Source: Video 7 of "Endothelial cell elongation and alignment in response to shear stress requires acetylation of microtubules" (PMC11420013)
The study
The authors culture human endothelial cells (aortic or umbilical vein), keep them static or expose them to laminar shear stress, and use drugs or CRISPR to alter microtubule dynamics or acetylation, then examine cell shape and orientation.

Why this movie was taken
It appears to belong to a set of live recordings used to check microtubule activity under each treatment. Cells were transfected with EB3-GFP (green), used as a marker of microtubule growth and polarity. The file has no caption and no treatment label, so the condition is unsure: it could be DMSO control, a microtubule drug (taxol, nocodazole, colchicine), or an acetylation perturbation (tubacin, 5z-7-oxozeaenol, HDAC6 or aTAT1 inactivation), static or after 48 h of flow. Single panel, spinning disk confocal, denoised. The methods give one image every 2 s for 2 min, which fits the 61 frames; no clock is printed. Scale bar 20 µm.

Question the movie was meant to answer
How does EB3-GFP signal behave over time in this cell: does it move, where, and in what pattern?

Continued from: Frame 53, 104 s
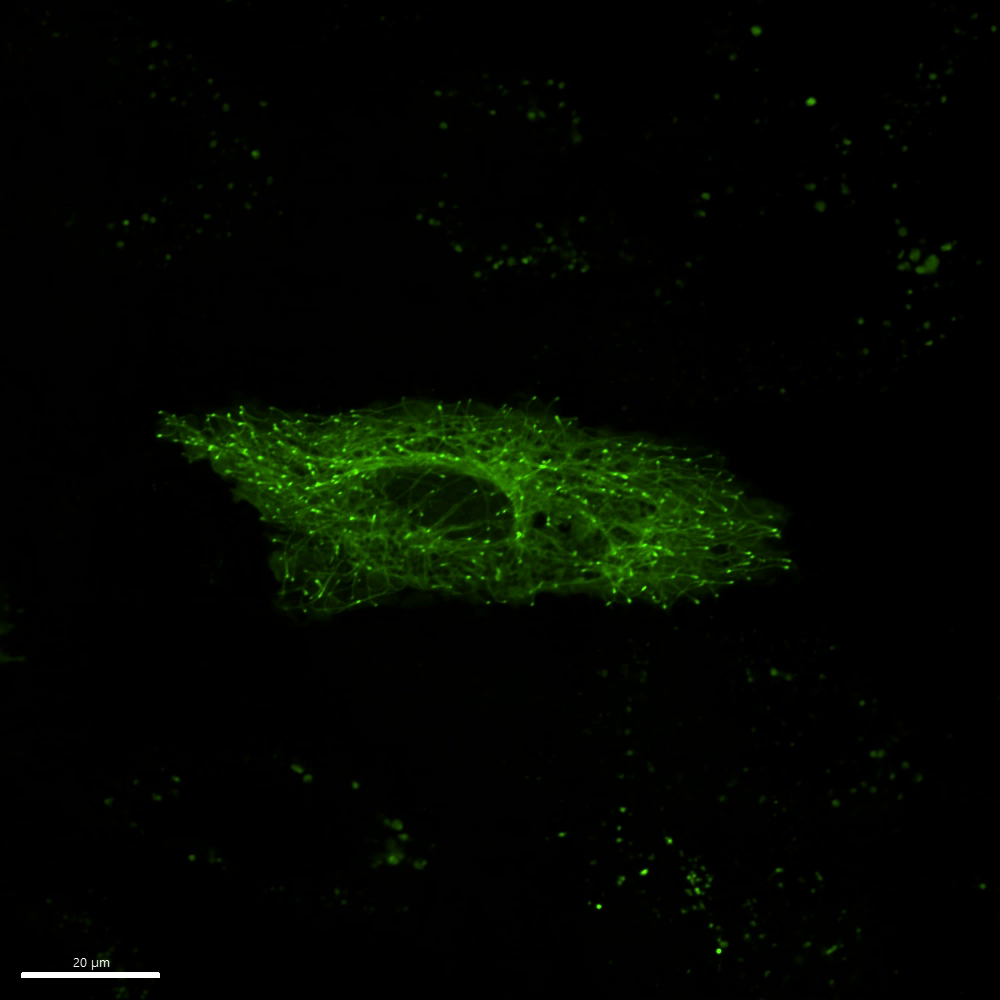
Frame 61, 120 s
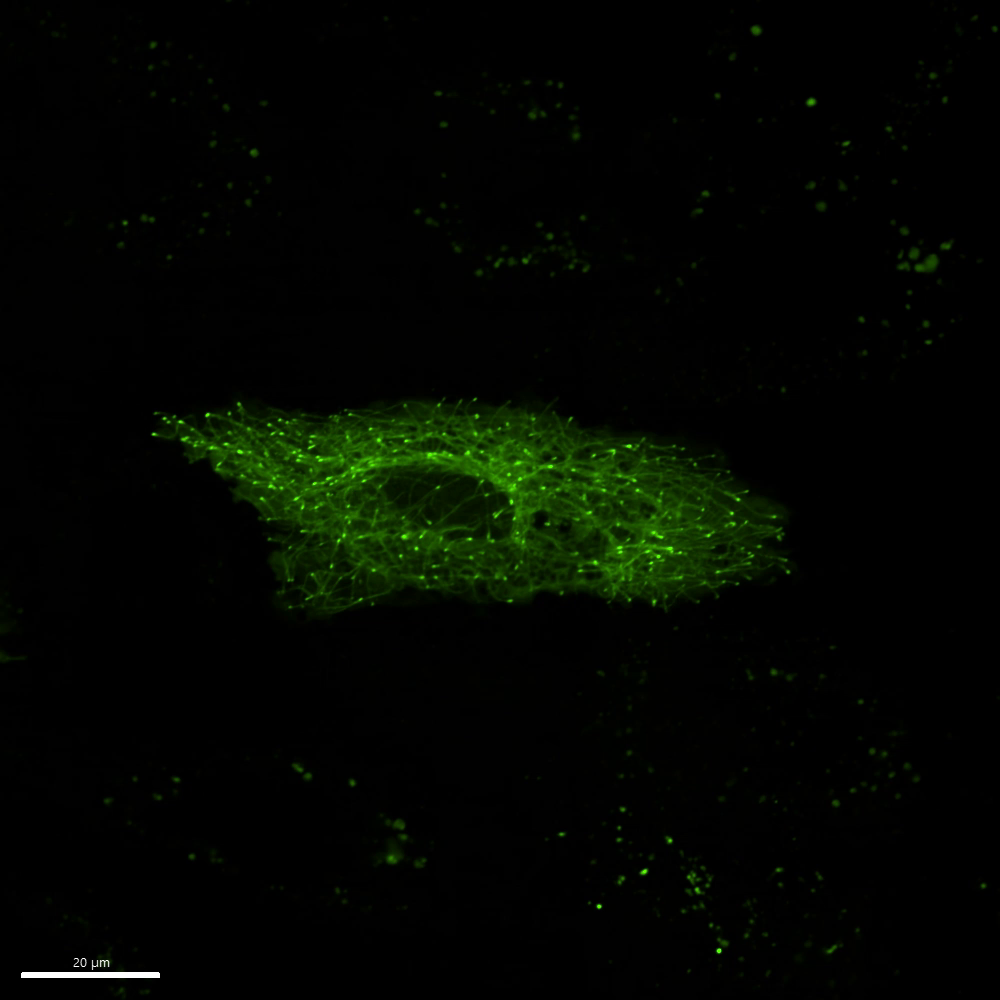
The two outermost microtubules at the pointed tip move back outward by roughly 0.7-0.8 µm, led by bright EB3-GFP caps, and regain the ground lost in the previous interval. Their rate, about 0.05 µm/s, matches the typical creep of ends elsewhere in this cell, and the cell edge and vesicles in neighbouring cells barely move. Slow regrowth after rescue therefore explains the return well, although filament sliding remains possible because the two ends move in step.

At the blunt tip, capped ends shift mainly sideways by up to about a micrometre, as bending would produce. A few caps along the margin below the nucleus dim or disappear, probably through pausing, shortening or loss of focus, while the array stays dense.

Over two minutes, EB3 stayed on slow ends that typically moved at about 0.05 µm/s, with local runs of 2-3 µm, stalls at the edge and occasional cap loss. A flow control from this study shows long comets running at about 0.34 µm/s. Nanomolar nocodazole slows and shortens EB3 comets in other cells, and at higher doses leaves them nearly stationary [PMC8606533]. Damped but living tips under nocodazole fit this well, though this compares one cell with one control at unmatched EB3 levels.

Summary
Microtubules grow by adding GTP-tubulin at their plus ends, and EB3 marks the young lattice there, so a cap that advances with its filament suggests growth. From 0 s this endothelial cell, labelled by the authors as nocodazole-treated after flow, holds a dense array with EB3-GFP at many tips and, more weakly, along shafts. Through 24 s most ends creep, and over the nucleus two opposed microtubules grow toward each other at about 0.1 µm/s. From 24 to 40 s ends over the nucleus and near the long edge advance 2-2.5 µm, then slow at the margin. By 56 s a shaft at the pointed tip has bowed behind its fixed end. One end at the lobe's corner crept about 1.1 µm between 40 and 56 s, lost its cap after 60 s and shortened near 0.3 µm/s. The outermost ends at the pointed tip dimmed and stepped back by 104 s, then returned outward by 120 s. The array stayed dense throughout, so growth was slow and uneven and losses were local.

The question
EB3-GFP sits mainly at microtubule ends and moves with them, but slowly: about 0.05 µm/s typically, with runs of 0.1-0.16 µm/s, against about 0.34 µm/s in a flow control from the same study. Spots creep along their own shafts in varied directions, with only a slight outward bias, and move least within a micrometre or two of the cell edge. The clearest evidence is the converging pair at 8-24 s, the long advances at 24-40 s, the catastrophe at 60-66 s and the step back and return at 96-120 s. Fast comets are rare: the same frame-to-frame tracking readily finds them in the control. Nocodazole has therefore damped tip growth without dissolving the array or stopping dynamic instability. The comparison rests on one cell each, and EB3 expression may differ.

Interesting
1. The shaft behind one outermost end at the pointed tip is straight at first and strongly bowed by 56-72 s, while its tip stays put. The microtubule may be growing against the edge and buckling, or motors may be pushing it from behind. I am confident of the bending, not its cause. Photoactivated tubulin marks on the shaft would separate growth from sliding.

2. The two outermost ends at the pointed tip dim, step back and return together between 88 and 120 s, without the cell edge moving. Brief shortening and rescue fits the caps, but the shared timing hints at a common pull or a focus change. Tubulin and EB3 imaged together, with dynein or myosin inhibited, would test this.

3. EB3 decorates shafts as well as tips, more than in the flow control. Overexpression is the likeliest reason, but not the only one: in other endothelial cells VEGF spreads EB1 along microtubules and slows growth without changing EB1 level [PMC3672205]. Low-level or endogenously tagged EB3, with and without nocodazole, would distinguish these.

